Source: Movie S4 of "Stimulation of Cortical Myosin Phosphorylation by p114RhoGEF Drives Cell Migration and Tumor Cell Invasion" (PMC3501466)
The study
The authors use siRNA to deplete p114RhoGEF or GEF-H1, two exchange factors that activate RhoA, and ask what each does in the movement of epithelial sheets and of single tumour cells, on coated surfaces and inside 3D matrices.

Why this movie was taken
It is the control for the 3D migration assays. MDA-MB-231 cells, an invasive human breast cancer line, were transfected with non-targeting control siRNA, plated on Matrigel, covered with a further layer of Matrigel (2.5 mg/ml) that was left to gel, and overlaid with medium containing 10% serum. Filming began about 16 h later, at 37°C with a 5x objective. The view is a single greyscale panel that appears to be transmitted light, with no fluorescent marker. There are 79 frames over 12 h, so roughly 9 min per frame if evenly spaced. No clock or scale bar is visible in the two frames checked. Companion movies show the depleted cells.

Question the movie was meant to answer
What shapes do control cells take in a 3D Matrigel matrix, and how, and how far, do they move over time?

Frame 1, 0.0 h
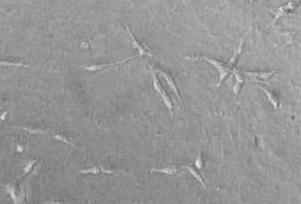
These MDA-MB-231 cells are breast carcinoma cells embedded between layers of Matrigel, a laminin- and collagen IV-rich gel whose pores are smaller than a cell body. In other work, such cells invade as elongated, mesenchymal-type cells: actin polymerisation pushes a protrusion forward, integrins grip the matrix, proteases such as MT1-MMP can widen the path, and actomyosin contraction pulls the nucleus and rear along. RhoA drives that contraction through ROCK and myosin II. Too little may leave the rear attached, while strong cortical contraction favours rounded, blebbing movement. p114RhoGEF and GEF-H1 each activate RhoA, so these control cells, with both factors intact, set the baseline of shape and travel against which depletion is judged.

About 16 h after embedding, most cells have already polarised: they are spindles with a thicker body, probably holding the nucleus, tapering into one or two long, thin processes. Only a few are compact and round, perhaps rounded for division, poorly attached or dying. Several cells meet at their tips or cross in a star-like cluster, possibly sharing tracks through the gel, though overlap at different depths would look similar. The elongated shapes suggest mesenchymal-type migration, but one frame cannot show which end leads or whether a cell is moving.

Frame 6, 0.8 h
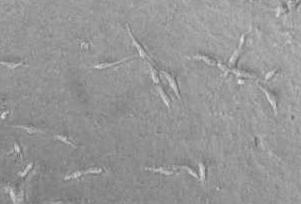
The control cells are migrating, and they cycle between extension and rear retraction within tens of minutes. The isolated spindle below the main groups advances by roughly a third of its length: its front pushes outward while its long, thin tail shortens, so its leading end is now clear. The cell with one long process does something different. Its process tip stays near its neighbour while the blunt body moves toward it, as expected if integrins anchor the front and actomyosin, probably RhoA-driven, pulls the nucleus and rear forward.

In the star-like cluster, side branches withdraw and the cells line up along a common axis, leaving one compact body beside it. Shared matrix tracks or cell contact could explain this alignment.

Two compact cells are not dying, as I had allowed: one stretches into a spindle and shifts along its axis, while the other grows short protrusions. Several neighbours barely move, so motility is uneven even with both GEFs present.

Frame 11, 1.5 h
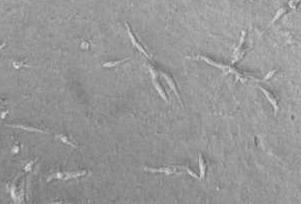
The control cells go on migrating, and their two ends are not always coupled. The isolated spindle travels about 40% of its length, with front and rear advancing almost together, so its length barely changes. Midway, material bunches into a bulge near the front, then a new tip extends beyond it. This fits repeated protrusion followed by forward transport of the body and prompt rear release, the step RhoA-driven actomyosin would support.

The cell with the long process behaves differently: its body still creeps toward the neighbour, but the tip now withdraws. My earlier picture of a stably anchored front therefore holds only temporarily; its adhesions probably loosened or were pulled free by contraction.

Shape is also reversible. One small cell stretches into a taper and then shortens, while the cell above it loses its processes and rounds up; contraction, detachment or mitotic entry could explain the rounding. Meanwhile, in the corner cluster beyond the star-like cluster, an edge cell extends a long process into open gel, although its body stays with its neighbours.

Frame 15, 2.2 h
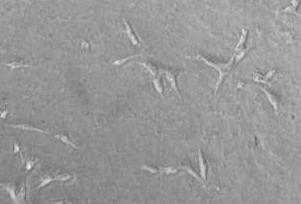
The control cells are now breaking contacts and rearranging, with adhesions in the gel made and released within tens of minutes. In the star-like cluster, a new branch grows from the junction and lengthens for about 20 minutes. The aligned chain then splits within about ten minutes: one cell becomes Y-shaped, material beyond it draws back toward the far neighbours, and a compact body remains between them. Such fast recoil suggests tension, plausibly RhoA-driven actomyosin, overcoming adhesion. The long spindle of the central group also pulls its inner tip off the cells below, but then shortens only slowly.

The group's side cell, whose tip had withdrawn, extends it again first and its body follows later, as in mesenchymal migration. The isolated spindle keeps going in the same direction: its centre advances by about a third of its length as it nears a corner of the field, with the rear moving up further than the front, so the cell shortens.

The cell that had rounded up sends out, loses and regrows a thin process, so mitotic entry now looks unlikely. The pair with a long process beside that corner changes shape with little net travel, so protrusive activity alone does not guarantee migration.

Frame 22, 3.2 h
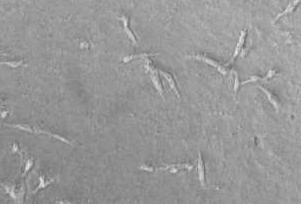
The control cells are switching between collapse and re-polarisation, with some protrusions lost much faster than they were built. In the star-like cluster, the free arm of the Y-shaped cell reaches into the gel until about 2.5 h. Most of it then withdraws within about 20 minutes; a short stub remains until 3.1 h and is gone by the end. Such rapid shortening suggests adhesion release under actomyosin tension, to which RhoA probably contributes.

The small compact cell nearby does the opposite: it stretches into a spindle and moves to the cluster's junction. Its ragged neighbours briefly bunch up, then send a tapered process toward it that appears to make contact. Following a shared matrix track or chance encounter would fit equally well.

In the central group, the side cell's body creeps forward while its tip extends past its neighbours. In the lower chain, the end cell slips off the upright spindle. The isolated spindle reaches the corner cells and shortens into a branched form, mainly because its rear catches up while its front slows. Its centre moves on by about another third of its earlier length, so this is the end of a real journey: since filming began it has covered slightly more than its own length.

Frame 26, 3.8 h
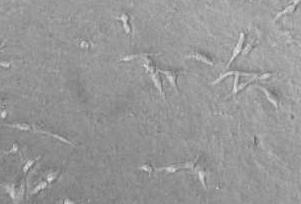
The control cells are re-polarising along new axes, and one does so within about 20 minutes. In the star-like cluster, the arm facing the central group pulls away from the junction and shortens. The compact body left there sends out two opposed processes, then spreads into a long, bent spindle as it loses contact with the upright cell above. Losing those contacts may have freed adhesions and tension to form a new axis, perhaps along existing matrix tracks. A neighbour that had bunched up stretches again toward the rounder cell.

Extension elsewhere does not hold. The spindle above the central group reaches toward it, then loses about half its length, mostly in the last ten minutes, again suggesting contractile release. The outer of the group's two parallel spindles draws in its tip by 3.5 h while sending out a side process, then partly regrows along its old line. The side cell meanwhile keeps its tip reaching past its neighbours, so cells in contact are not retracting together.

Near the corner, the branched cell now resolves into two bodies. Without clear prior mitotic rounding, separation of overlapping cells is likelier than division.

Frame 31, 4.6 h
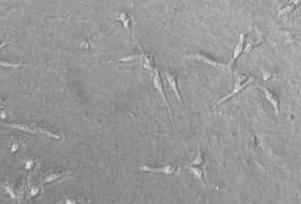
The control cells are remaking their network, and polarity can be lost or even reversed as quickly as it formed. In the star-like cluster, the newly bent spindle first thins its free arm, then collapses into a compact body at the junction between 4.3 and 4.5 h. This fits failed adhesions and actomyosin recoil, so its new axis was temporary. The adjoining diagonal spindle lengthens into open gel, and the rounder cell beyond ends up isolated. The neighbour facing the centre stretches to the base of the upper arm by about 4.2 h, apparently making contact.

In the central group, the side cell reaches across its neighbours again by 4.2 h, then loses that tip and by 4.5 h sends a fine process from its opposite, formerly blunt end: front and rear have begun to swap. The two parallel spindles lengthen, the inner one far into open gel. A thin process also rises from this group at 4.5 h and spans the gap to the cell above by 4.6 h; contact guidance or chance could explain the link.

In the lower chain, the upright cell gathers into a compact body and its bridge weakens. The two corner bodies separate further, which alone cannot exclude division. Beside them, the outer cell of the long pair starts to back along the strand it shares with its partner after 4.3 h.

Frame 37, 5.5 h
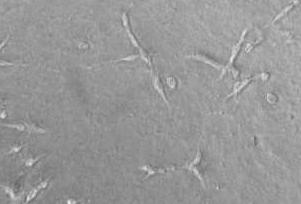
The control cells now show a change shared by two separate spindles: each withdraws its processes and rounds up within about 10-20 minutes. The outer spindle of the central group collapses between 5.2 and 5.4 h, and the one beyond the star-like cluster follows by 5.5 h. Both end with smooth outlines, which fits mitotic rounding, when RhoA and myosin II stiffen the cortex, but detachment or contractile collapse remains possible until daughters or re-spreading appear.

The round cell above the central group does the opposite. From 4.8 h its body elongates along the thin link until it forms a thick, continuous strand with the group. The link had grown out from the group, so the cell probably spreads along a neighbour's process or an old track rather than one of its own. The group's side cell extends its fine new process further into open gel with little body travel.

The outer cell of the long pair near the corner backs steadily along the shared strand, by almost a cell length from 4.3 to 5.5 h, until it overlaps its partner. Sustained travel can therefore reverse a cell's earlier position, although part of its fading could be a move out of focus.

In the star-like cluster, the compact body rejoins the upper cells, while the diagonal spindle becomes linked to the formerly isolated rounder cell. In the lower chain, one cell's body shifts outward, leaving a thin, beaded tail, suggesting slow rear release.

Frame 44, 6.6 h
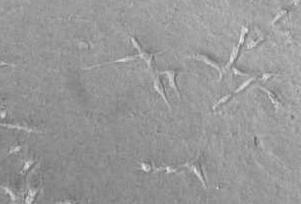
Mitosis explains the paired rounding: both control cells divide, so neither was a failed migrator. The rounded cell beside the central group stays smooth until 5.8 h and is two bodies by 6.0 h; the one beyond the star-like cluster becomes two-lobed at 6.3 h. Each therefore spends about 40-45 minutes rounded. RhoA normally drives cortical rounding and cytokinesis; in HeLa cells another exchange factor, Ect2, activates it for both (PMC3763371), so these divisions need not involve either GEF studied here. By 6.6 h both progeny pairs have elongated and put out processes, roughly along the line their mother had occupied, though individual daughters are hard to separate. In other cultured cells, retraction fibres guide daughters back over the mother's footprint (PMC7614879). Re-adhesion and re-polarisation take well under an hour.

Migration continues around them. The upper strand of the central group draws its free end steadily inward, while the side spindle's fine process thickens and lengthens outward. In the star-like cluster, the compact body reaches the rounder cell by 6.2 h, and that cell then extends beyond it. The diagonal spindle advances its outer tip and develops two swellings, perhaps passage through a constriction or two overlapping cells.

In the lower chain, the beaded "tail" gathers into a distinct body, so it may be another cell rather than a trailing rear.

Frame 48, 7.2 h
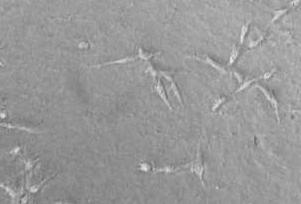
The control cells are sorting out of shared strands, which shows that some of the "long cells" were probably several cells in file. The diagonal spindle's two swellings draw apart: the neck thins, the outer body becomes compact and ragged, and by 7.2 h the link has almost vanished. This favours two cells over my suggested passage through a constriction. The star-like cluster's upper arm likewise resolves into two bodies without prior rounding, so tandem cells sliding apart are likelier than division.

Meanwhile, the short cell at that cluster's junction extends to the diagonal cell, apparently making contact by 7.1 h, as the left arm's hooked end withdraws and realigns. Beyond them, a spindle lengthens its tip into open gel.

In the central group, the upper strand's free end shortens slowly at first, then faster after 6.9 h, as contractile rear retraction would produce. The lower chain's end cell swings upright and broadens, while a corner cell grows a long new process.

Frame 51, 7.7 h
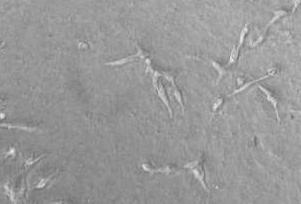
The control cells are now showing body-follows-process migration beside abrupt retraction, so protrusion leads to travel only when its front holds. In the corner cluster, the cell that grew a long process moves its body along it while the tip stays roughly in place. This fits an integrin-anchored front, with actomyosin pulling the nucleus and rear forward. Its neighbour draws in its branches by 7.4 h, then forms one dominant process by 7.5 h, re-polarising within about ten minutes.

The central group's side spindle holds its length until 7.4 h, then loses its outer tip by 7.5 h and stays short; sudden adhesion release under tension would explain this. Meanwhile, the group's two parallel spindles advance outward.

In the star-like cluster, the left arm's cell shortens into a Y, leaving a faint thin tail, while the junction cell loses contact and rounds up. The upper arm's two bodies link again, so their earlier separation was temporary. The lower chain's end cell withdraws its upper process and extends its opposite tip.

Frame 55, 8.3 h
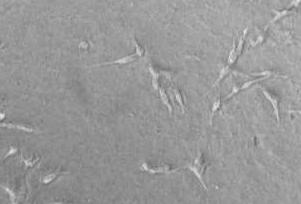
The control cells are re-polarising after contact loss, and the junction cell's rounding in the star-like cluster proves reversible. By 7.8 h it meets the diagonal cell, and by 8.0 h it has elongated along the same axis toward the ragged outer body. That body grows a new thin process on its far side, and the file of cells re-forms; existing tracks or contact guidance could explain the shared axis. The left-arm cell separates from its thin tail by 8.0 h and then becomes a spindle in line with the upper arm. A faint strand stays behind, probably a torn-off trailing fibre, which would fit contraction outpacing adhesion release.

In the central group, the upper cells part from the paired spindles by 8.0 h. The side spindle then regrows a long process into open gel, though its body barely moves, so its earlier tip loss was temporary. In the lower chain, the end cell withdraws its inward arm but keeps a thin link.

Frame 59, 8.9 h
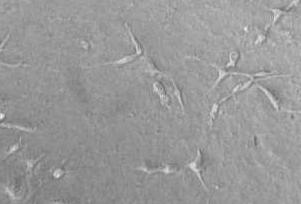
The control cells can dismantle a long protrusion faster than they build one, and the star-like cluster's upper arm shows it best. The arm starts to shorten by 8.5 h, when two bodies are still visible in it, and by 8.6 h has gathered into one round body on a short stalk at the junction. A small speck remains near its former tip, joined to the body by faint threads that are probably retraction fibres. Adhesion release under actomyosin tension fits, but mitotic rounding cannot yet be excluded. The left-arm cell meanwhile becomes three-pronged, with a long process reaching toward the diagonal file, so its spindle alignment was temporary.

In the central group, the paired spindles diverge. One loses its outer tip by 8.6 h, thickens into a ragged body and separates from the upper cells by 8.9 h. The other keeps its tip anchored while stretching into a thin strand. Above them, the upper cell steadily extends a process into open gel while its body hardly moves.

The cell that had moved along its long process near the corner keeps travelling outward, by about one rounded-cell diameter since 8.3 h. It then rounds up between 8.8 and 8.9 h but keeps thin processes, consistent with retraction fibres and possible mitotic entry.

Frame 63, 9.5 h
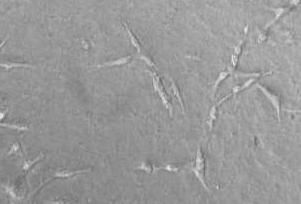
The control cells are re-extending after collapse, and the regrowth largely follows paths they had already occupied. The rounded cell near the corner re-spreads by 9.1 h, pushes out opposed processes by 9.2 h and is a long spindle by 9.5 h, its body still edging away from the corner. With no division visible, mitotic entry now looks unlikely; its retained thin processes probably kept adhesions that guided re-spreading.

In the star-like cluster, the collapsed upper arm becomes pear-shaped by 9.1 h and two-lobed by 9.2 h, then lengthens until it reaches the speck near its former tip. Daughters of a late division or the arm's two earlier cells drawing apart after piling up would both look like this, and the frames cannot separate them. The speck and its threads were probably an anchored remnant marking the old track. The three-pronged cell loses its outer branch by 9.1 h and tapers by 9.5 h.

In the central group, the ragged cell stretches back to the upper cells by 9.2 h, while the upper cell's body finally shifts outward along its process. In the lower chain, the two inner cells part into separate compact bodies by 9.2 h, and the end cell's body moves into its upper process mainly after 9.4 h, again fitting contractile transport behind an anchored front.

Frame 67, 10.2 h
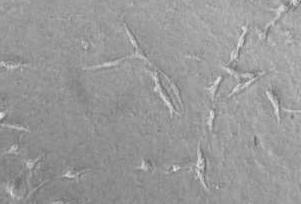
The control cells are dismantling the star-like cluster, mainly through tail and contact release. The thin process joining the diagonal file to its outer body breaks by about 9.7 h and then shortens toward the file, leaving that body alone. The neighbouring spindle pulls back its inner tip by 10.0 h and ends blunt, while the left-arm cell leaves the junction and sprouts side branches. This fits actomyosin tension, to which RhoA probably contributes, overcoming adhesion. The upper arm instead shifts its swellings outward and smooths into a strand reaching the former speck, supporting body transport along an anchored track.

In the central group, the side spindle lengthens at both ends and bridges to the upper cells, so it stretches more than it travels. The thin parallel spindle extends back to the group's junction, enclosing a narrow gap with its partner.

The re-extended cell leaving the corner shortens and becomes ragged because it gives up its rear: it separates from a trailing strand that still reaches the corner. Its body meanwhile keeps advancing, by most of a rounded-cell diameter, so losing length here is rear release during migration and not collapse. The lower chain's link fades as its inner cell creeps toward the upright one.

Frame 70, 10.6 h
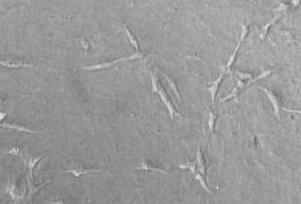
The control cells are rebuilding contacts in the star-like cluster while others slide apart, so the dismantling I described was only partial. The left-arm cell stays short and branched until 10.5 h, then extends back to the base of the upper arm by 10.6 h; a retained track could guide this rapid return. The diagonal file resolves by 10.3 h into two bodies joined by a thin neck, which fades by 10.6 h. With no prior rounding, tandem cells separating is likelier than division.

In the lower chain, the inner cell's body moves up to the upright spindle and appears to touch it by 10.6 h, as its old link would allow if anchored and under tension. The compact cell behind it sends out a tapered process after 10.5 h. The migrating cell from the corner lengthens its leading process toward this chain while its body advances by about half a rounded-cell diameter, so extension and translocation run together at much the same pace as before.

In the central group, the upper cells again part from the paired spindles, as material in the side spindle thickens near the junction, suggesting inward body transport.

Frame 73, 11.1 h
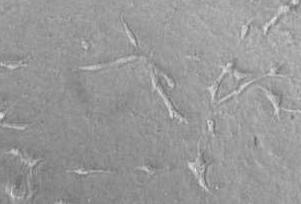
The control cells are separating along one arm of the star-like cluster while rejoining along another. The upper arm draws into two bodies with a thinning thread between them from 10.8 h; the thread is gone by 11.1 h, leaving a compact outer cell and an inner body gathered at the junction. The outer cell forms where the small speck had been, after swellings moved out along the arm, so body transport along an anchored track fits. Because the arm had rounded and then become two-lobed near 9 h, these could be sister cells, or two cells that were in file before. The diagonal file instead re-extends toward its outer body, apparently making contact by 11.1 h as that body sends a thin process into open gel.

In the central group, the thin parallel spindle fades along its outer part, then recoils into a short club after 10.9 h, as expected if its front adhesions fail under actomyosin tension. Its partner meanwhile pushes its tip outward, so neighbouring cells behave independently.

In the lower chain, the inner cell merges its outline with the upright spindle. The compact cell's new process is lost by 10.8 h, while the migrating cell's body moves on along its own process by most of a rounded-cell diameter, as extension before translocation would predict.

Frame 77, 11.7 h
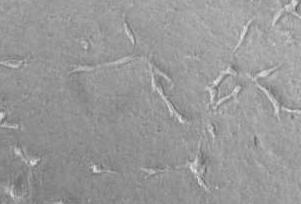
The control cells are exchanging contacts in the star-like cluster, mainly by abrupt recoil and re-extension. The diagonal cell still reaches toward its outer body at 11.4 h, but by 11.5 h its outer end has swung inward, and it finishes as a shorter club. Adhesion failure under actomyosin tension, probably RhoA-supported, would explain this. The outer body sharpens into a spindle while its neighbour's inner process reaches it by 11.7 h. The upper arm's compact outer cell roughly doubles in length after 11.4 h, mostly back toward the junction, so its isolation did not prevent re-polarisation.

Between the corner and the lower chain, the migrating cell withdraws its rear by 11.4 h and shifts its body along its process by about one rounded-cell diameter, completing another round of the mesenchymal sequence it has repeated since leaving the corner. The compact cell of the chain regrows a process, which appears to reach the upright cell.

The central group's side spindle thins at mid-length as its outer tip advances; it may be two cells in file.

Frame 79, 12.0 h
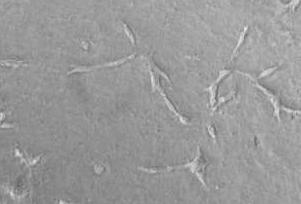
The control cells are still re-polarising at the end of the movie. The migrating cell that had left the corner loses its process by 11.8 h and is round and smooth by 12.0 h. Contractile collapse or mitotic entry would both fit, and the movie ends too soon to decide. By then it lies about six rounded-cell diameters from where it set out at 7.2 h, an almost one-way journey. The lower chain's compact cell instead stretches toward the upright cell, forming a nearly continuous strand.

In the star-like cluster, the neighbour's inner process crosses the gap to the junction cell by 11.8 h, probably by contact or a shared track. The club-shaped diagonal cell draws its bulk inward, leaving a faint outer end. The upper arm's outer cell withdraws its far end as its inner tip nears the junction, fitting coupled migration. In the corner cluster beyond it, an outward arm fades at 11.8 h and is gone by 12.0 h, probably by retraction.

Overall, these controls are mainly elongated but reversible in shape. Repeated extension and retraction often produce little lasting travel, but a minority of cells turn it into sustained, directed movement.

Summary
These MDA-MB-231 cells are embedded in Matrigel and move mainly by a mesenchymal-type cycle: a thin process extends, its tip grips, the body is drawn along it, and the rear releases. In this kind of migration, actin polymerisation and integrins typically serve the front, while RhoA-driven actomyosin moves the body and rear; none of these was imaged. Most cells were already spindles at 0.0 h. An isolated spindle travelled steadily to the corner (0.0-3.2 h), but many protrusions failed, often collapsing within 10-20 minutes (2.5-4.5 h), and one cell began to swap front and rear (4.5 h). Two cells rounded at 5.4-5.5 h, became two bodies at 6.0 and 6.3 h, and the progeny had re-elongated by 6.6 h. Later, chains split and re-formed (7.2-11.1 h), while one cell moved from the corner toward the lower chain almost without pause (7.2-11.8 h). The star-like cluster was rearranged by 12.0 h, whereas the central group reoccupied many of its original lines. A small round cell near that group stayed put throughout, so stage drift does not explain the movement.

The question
The movie answers this partly. Shape is clear: control cells are mainly elongated spindles with one or two processes, and branched or rounded forms are mostly temporary (0.0, 3.8, 7.2 and 10.2 h). Mode is fairly clear: extension followed by body movement and rear release, at 0.0-3.2 h and repeatedly from 7.2 to 11.7 h. Distance can be given only relative to the cells. The isolated spindle covered slightly more than its own length, between five and six rounded-cell diameters, in 3.2 h. The cell leaving the corner covered about six diameters in 4.8 h, nearly in one direction. The outer cell of a pair backed by about three in 1.2 h. Many others returned or stayed. Missing scale, crossing cells and unresolved depth prevent reliable absolute speeds. The movie alone cannot show what either GEF contributes; that needs the depleted cells. The direction cannot be assumed: in other work, depleting the scaffold BNIP-2 lowered RhoA activity in MDA-MB-231 cells and increased their migration (PMC7399486).

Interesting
1. Cells return to the same paths. The area covered by the central group overlaps its starting area by 48% at 3.7 h, 59% at 10.2 h and 47% at 12.0 h, against about 14% for displaced copies. Cells may carve or align lasting tracks, but simple persistence of the same cells in place would also raise overlap. I am fairly sure of the reuse, less of its cause. Reflection imaging of labelled matrix, with and without an MMP inhibitor, would test this.

2. Progeny re-elongate about 20-40 minutes after becoming two bodies, and the pair beyond the star-like cluster refills most of the mother's footprint. In other cells, retraction fibres guide this (PMC7614879). The divisions are fairly certain; guidance here is a guess. Labelling membrane, nuclei and integrins would show whether daughters follow the mother's fibres.

3. Some retractions are abrupt: the upper arm lost about half its length between 8.5 and 8.6 h and took an hour or so to recover. This suggests stored tension released when adhesions fail. Across the whole field the imbalance is slight, with large sudden losses of cell area only a little commoner than large gains, and processes leaving focus could exaggerate it. A RhoA biosensor, laser cutting and ROCK inhibition, compared between the two GEF depletions, could separate contraction from weak adhesion.

